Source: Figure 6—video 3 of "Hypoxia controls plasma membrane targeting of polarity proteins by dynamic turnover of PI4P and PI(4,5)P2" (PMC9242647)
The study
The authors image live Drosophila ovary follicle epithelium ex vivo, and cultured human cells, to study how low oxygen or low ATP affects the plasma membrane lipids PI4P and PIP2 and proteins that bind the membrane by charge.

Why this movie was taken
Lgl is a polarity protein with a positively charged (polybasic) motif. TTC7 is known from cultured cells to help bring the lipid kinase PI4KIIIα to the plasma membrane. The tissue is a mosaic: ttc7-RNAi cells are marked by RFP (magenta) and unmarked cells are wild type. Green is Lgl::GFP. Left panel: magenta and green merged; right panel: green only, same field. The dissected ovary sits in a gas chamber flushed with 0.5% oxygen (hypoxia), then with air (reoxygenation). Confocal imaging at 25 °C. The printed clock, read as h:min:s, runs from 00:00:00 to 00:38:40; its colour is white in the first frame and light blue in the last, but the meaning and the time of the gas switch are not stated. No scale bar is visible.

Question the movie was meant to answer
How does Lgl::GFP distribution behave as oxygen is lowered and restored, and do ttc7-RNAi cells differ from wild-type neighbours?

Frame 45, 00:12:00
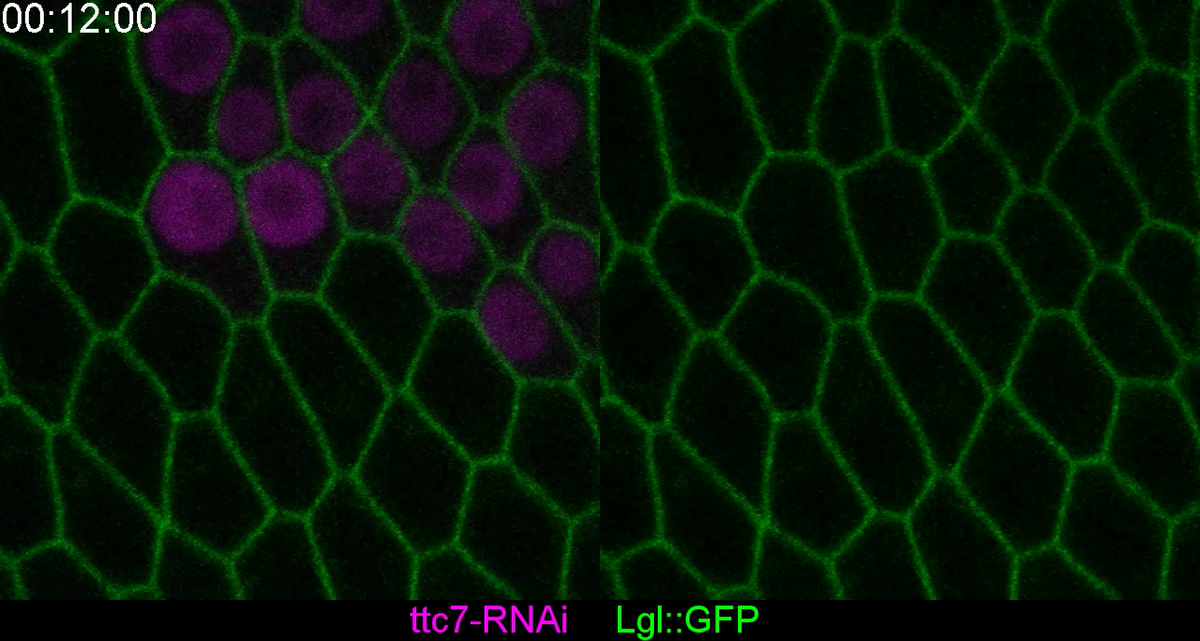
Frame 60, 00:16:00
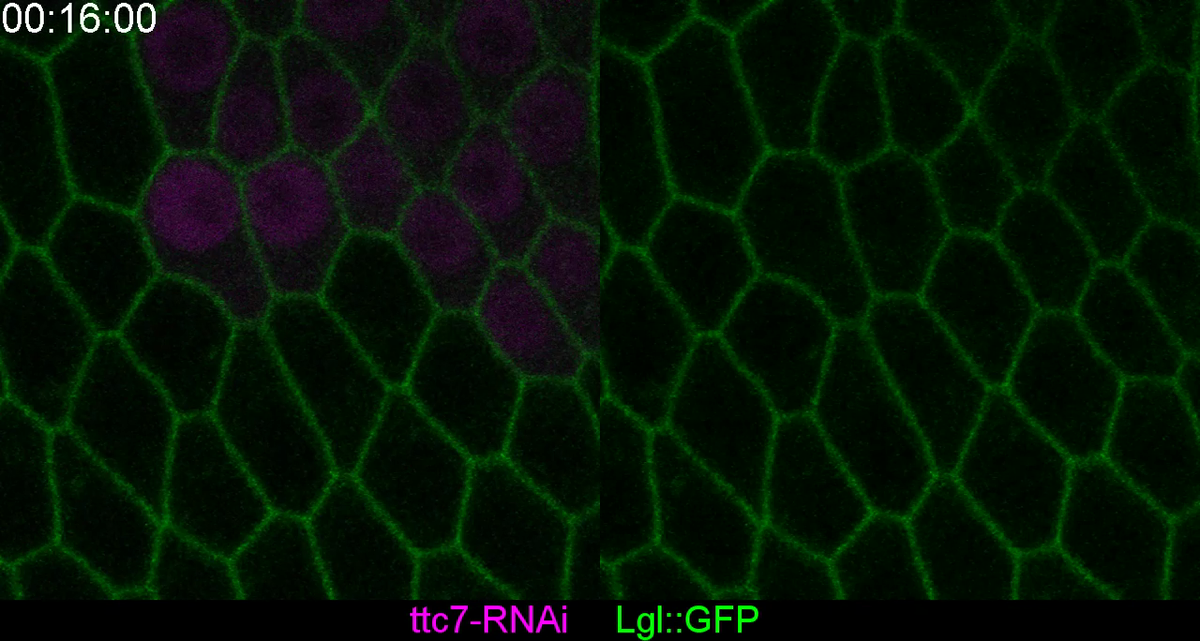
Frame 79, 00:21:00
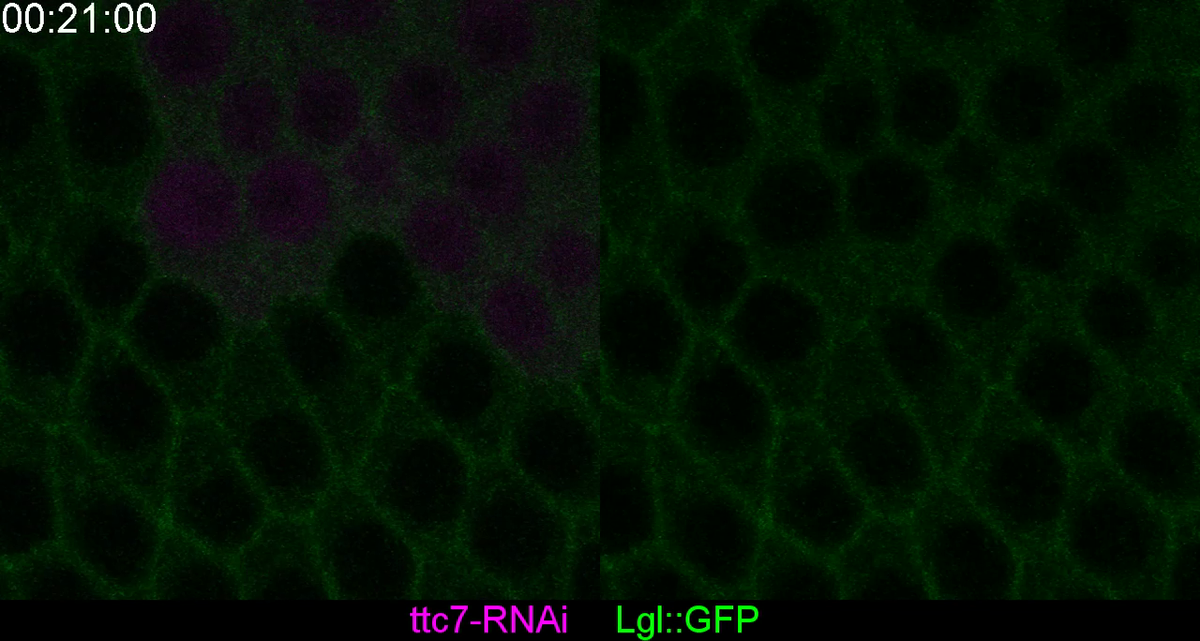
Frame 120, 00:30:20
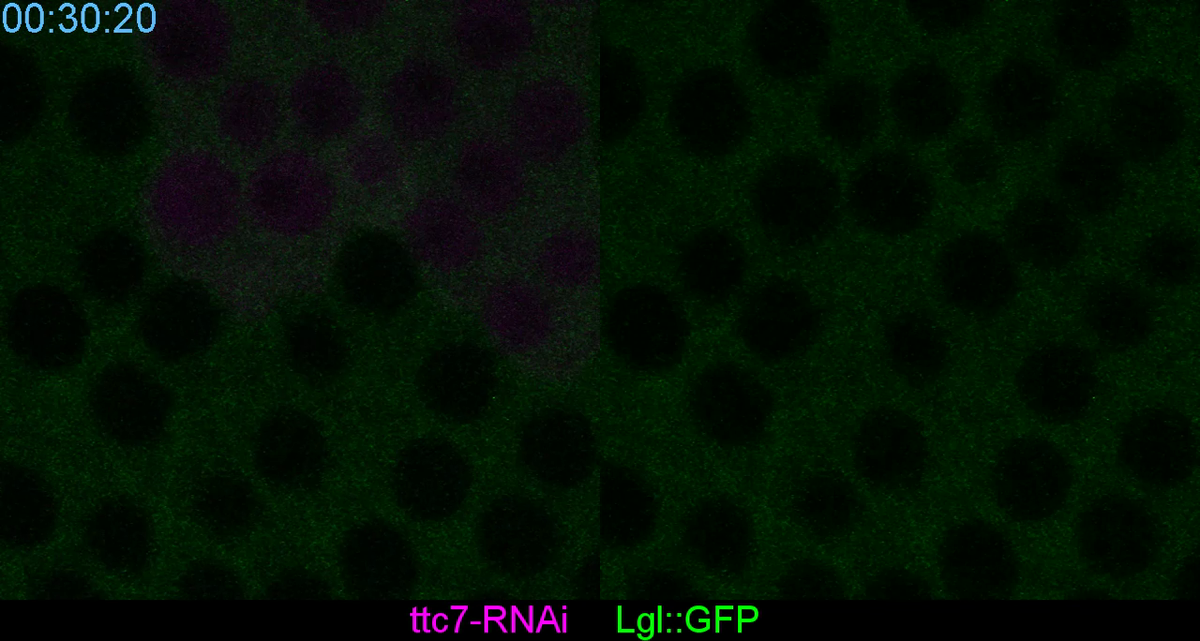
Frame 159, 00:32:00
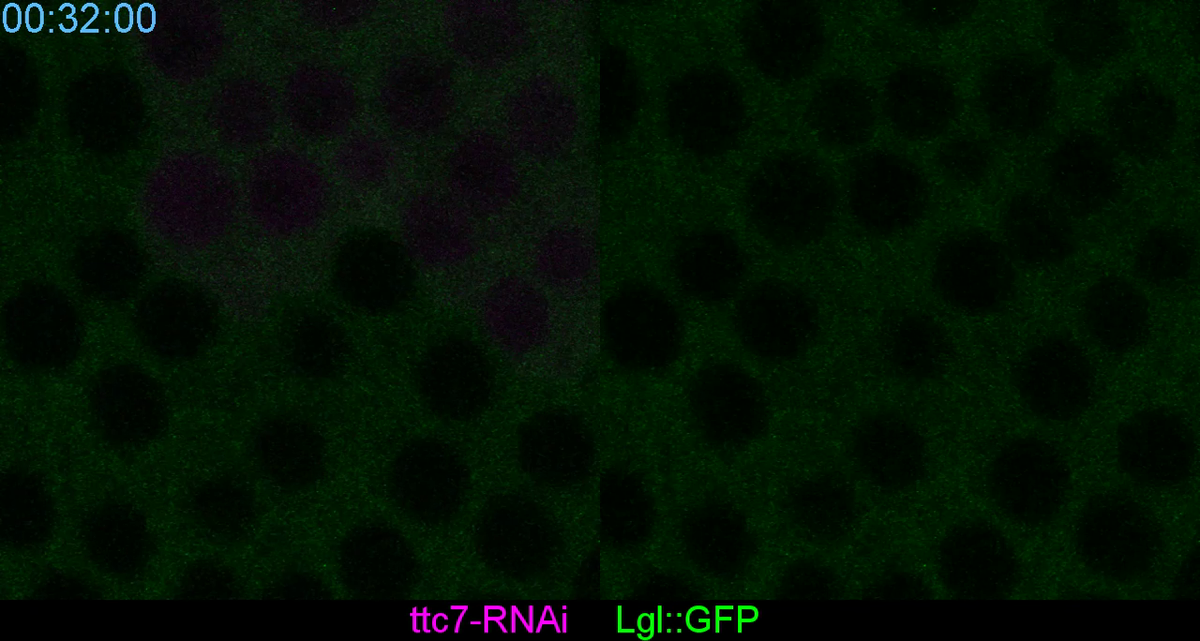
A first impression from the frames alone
Nuclear RFP marker leaks out before Lgl is released and returns before Lgl rebinds. Frames: nuclear RFP falls and clone cytoplasm gains RFP from about 9-12 min, while Lgl outlines are still continuous. From about 33:50 nuclei refill, and at 34:40-34:50 many are bright while their borders are still faint. Bleaching cannot raise the cytoplasmic signal or be undone. Established: Ran-dependent import needs GTP, which is maintained by ATP. Inference: the clone marker may be an unplanned per-cell energy readout, placing an energy change before membrane release and energy recovery before rebinding. The background does not mention this behaviour.

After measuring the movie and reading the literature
Nuclear marker leaks out before membrane protein detaches
When gene-knockdown cells of the fly egg chamber run out of oxygen, their red nuclear marker usually spills into the cytoplasm before a membrane-bound protein lets go, and after air returns it usually re-enters nuclei before the protein rebinds in those slowed cells, but not reliably before normal neighbours recover.

The clone marker does move. RFP starts in the nuclei of ttc7-RNAi cells. From about 9 min nuclear signal falls and the same cells' cytoplasm brightens, while Lgl still outlines every cell. Median nuclear RFP drops from 66 to about 19 and cytoplasmic RFP rises from 6 to 14; unmarked cells stay near 1 in red although their green changes, so this is not bleed-through. In 12 of 12 clone cells nuclear contrast is half lost (12-14 min) before the Lgl at their borders (16.3 min); wild-type Lgl follows at 17.7 min. Recovery argues against bleaching, and nuclear discs of similar area argue against focus.

The dispersal repeats in all four other movies opened, covering ttc7, PI4KIIIα and PI4K-3KD knock-downs and three green reporters. Over five movies RFP left first in 46 of 55 cells, tied in 3 and left later in 6. The lead varies: about 14 min in 20 of 20 cells for PLC-PH, but about one frame for Lgl in PI4K knock-downs. Stills of PI4K-2KD clones, whose membranes behave like wild type, also show dispersed then restored RFP. This favours a hypoxia response over a TTC7 effect, but no RFP-only clone exists to test it.

The return needs more care. Nuclei refill before the clone's own membrane signal in 12 of 12 cells here, by about 0.6 min, and in 48 of 56 over five movies, but in only 4 of 8 in the PI4P movie. Wild-type Lgl returns on the same curve as the RFP here. Locally, wild-type membranes came first in 21 of 35 comparisons, RFP first in 11. An extrapolated fit gives RFP a 1.5 min lead, so the comparison is not settled. The knock-down itself delays clone membranes, as the paper reports, and that is enough to explain the order. Energy recovery before rebinding in normal tissue is not shown.

The likely cause, failure of energy-dependent nuclear import, is inferred. The paper's follicle-cell ATP sensor falls by 11 min and rises minutes after air, and drug-induced ATP depletion reversibly slows import of CapG in cultured cells. ATP was not imaged with RFP, the RFP construct is not in the resources table, and leakier pores are not excluded. Early RFP loss does not prove earlier energy loss, since two readouts can have different thresholds.

The paper shows the dispersal in figures 4, 6 and 3-supplement 1; I found no description or plot of it. It is a real, repeated, unremarked case of a known response.

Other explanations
1) Focus or z drift: unlikely (<5%) for the release; nuclei stay visible as green-excluding discs of similar area while cytoplasmic RFP doubles. May affect late amplitudes. No z-stack available.
2) Photobleaching: not the main cause; nuclear signal recovers and cytoplasm gains.
3) Bleed-through of cytosolic GFP: excluded; WT red stays near 1.
4) Raised pore permeability instead of, or together with, import arrest: not excluded (about 20%). Lgl::GFP stays out of nuclei, so no gross rupture; in fig6-v2 both PLC-PH::GFP and RFP even out across the nucleus.
5) Dimming of RFP on top of redistribution: possible, as in-plane total falls by about half, but it cannot raise cytoplasmic RFP.
6) An effect of the knock-downs rather than hypoxia: unlikely for the dispersal (several knock-downs including PI4K-2KD), but untested without RFP-only clones, since WT cells have no RFP. A knock-down effect on its timing is open.
7) RFP refill marks an energy recovery that precedes rebinding in every cell: not supported; WT membrane first in 21, tied 3, RFP first in 11 of 35. The extrapolated plane fit (1.5 min RFP lead) points the other way but is weak.

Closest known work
Nearest opened: PMC11455965. In breast cancer cells azide plus 2-deoxyglucose reversibly slows nuclear import of CapG-GFP within 15 min; it cites Miyamoto et al. for ATP depletion impairing transport through loss of RanGTP. Same: energy loss reversibly impairs nuclear import. Different: drug not hypoxia, cultured cells, a FRAP assay of one cargo, no membrane protein.
PMC9242647 (source; opened): same hypoxia, ATP fall and membrane loss; RFP dispersal visible but undescribed. In HEK cells PI4P recovery precedes detectable ATP-sensor rise and PIP2 coincides with it, which goes against a simple energy-first order.
PMC12945098 (opened): ATP depletion did not detectably change pore radius in U2OS cells, yeast pores reported to shrink; bears on the permeability rival.
PMC4375889 (search result only): importin-beta alters pore permeability in a Ran-dependent manner.
Left as new: the timing of marker exit and refill relative to membrane release and rebinding in living fly epithelium. The classic ATP-depletion/Ran papers were not retrieved and are recalled leads only.

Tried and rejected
Plane fit of WT recovery to clone positions: gives a 1.5 min RFP lead, against my reading, but extrapolates outside the WT region (residual 0.6 min). Per-cell coupling of refill with membrane return is inconsistent: r = 0.40, and 0.90, -0.13, 0.03, 0.40, -0.18, so no tight coupling is claimed; release timing correlation was about 0. Whole-clone curves were confused by puncta, starting RFP and mixed recovery times; they gave RFP refill after the clone membrane in fig6-v1 and WT first or tied in 5 of 5. Main-movie WT loss time from a check (9 min) was rejected in favour of a check. A check recovery values were unregistered and not used for timing. Fig6-v1 membrane timing is unreliable because of bright puncta; a check measured only 4 main-movie cells.

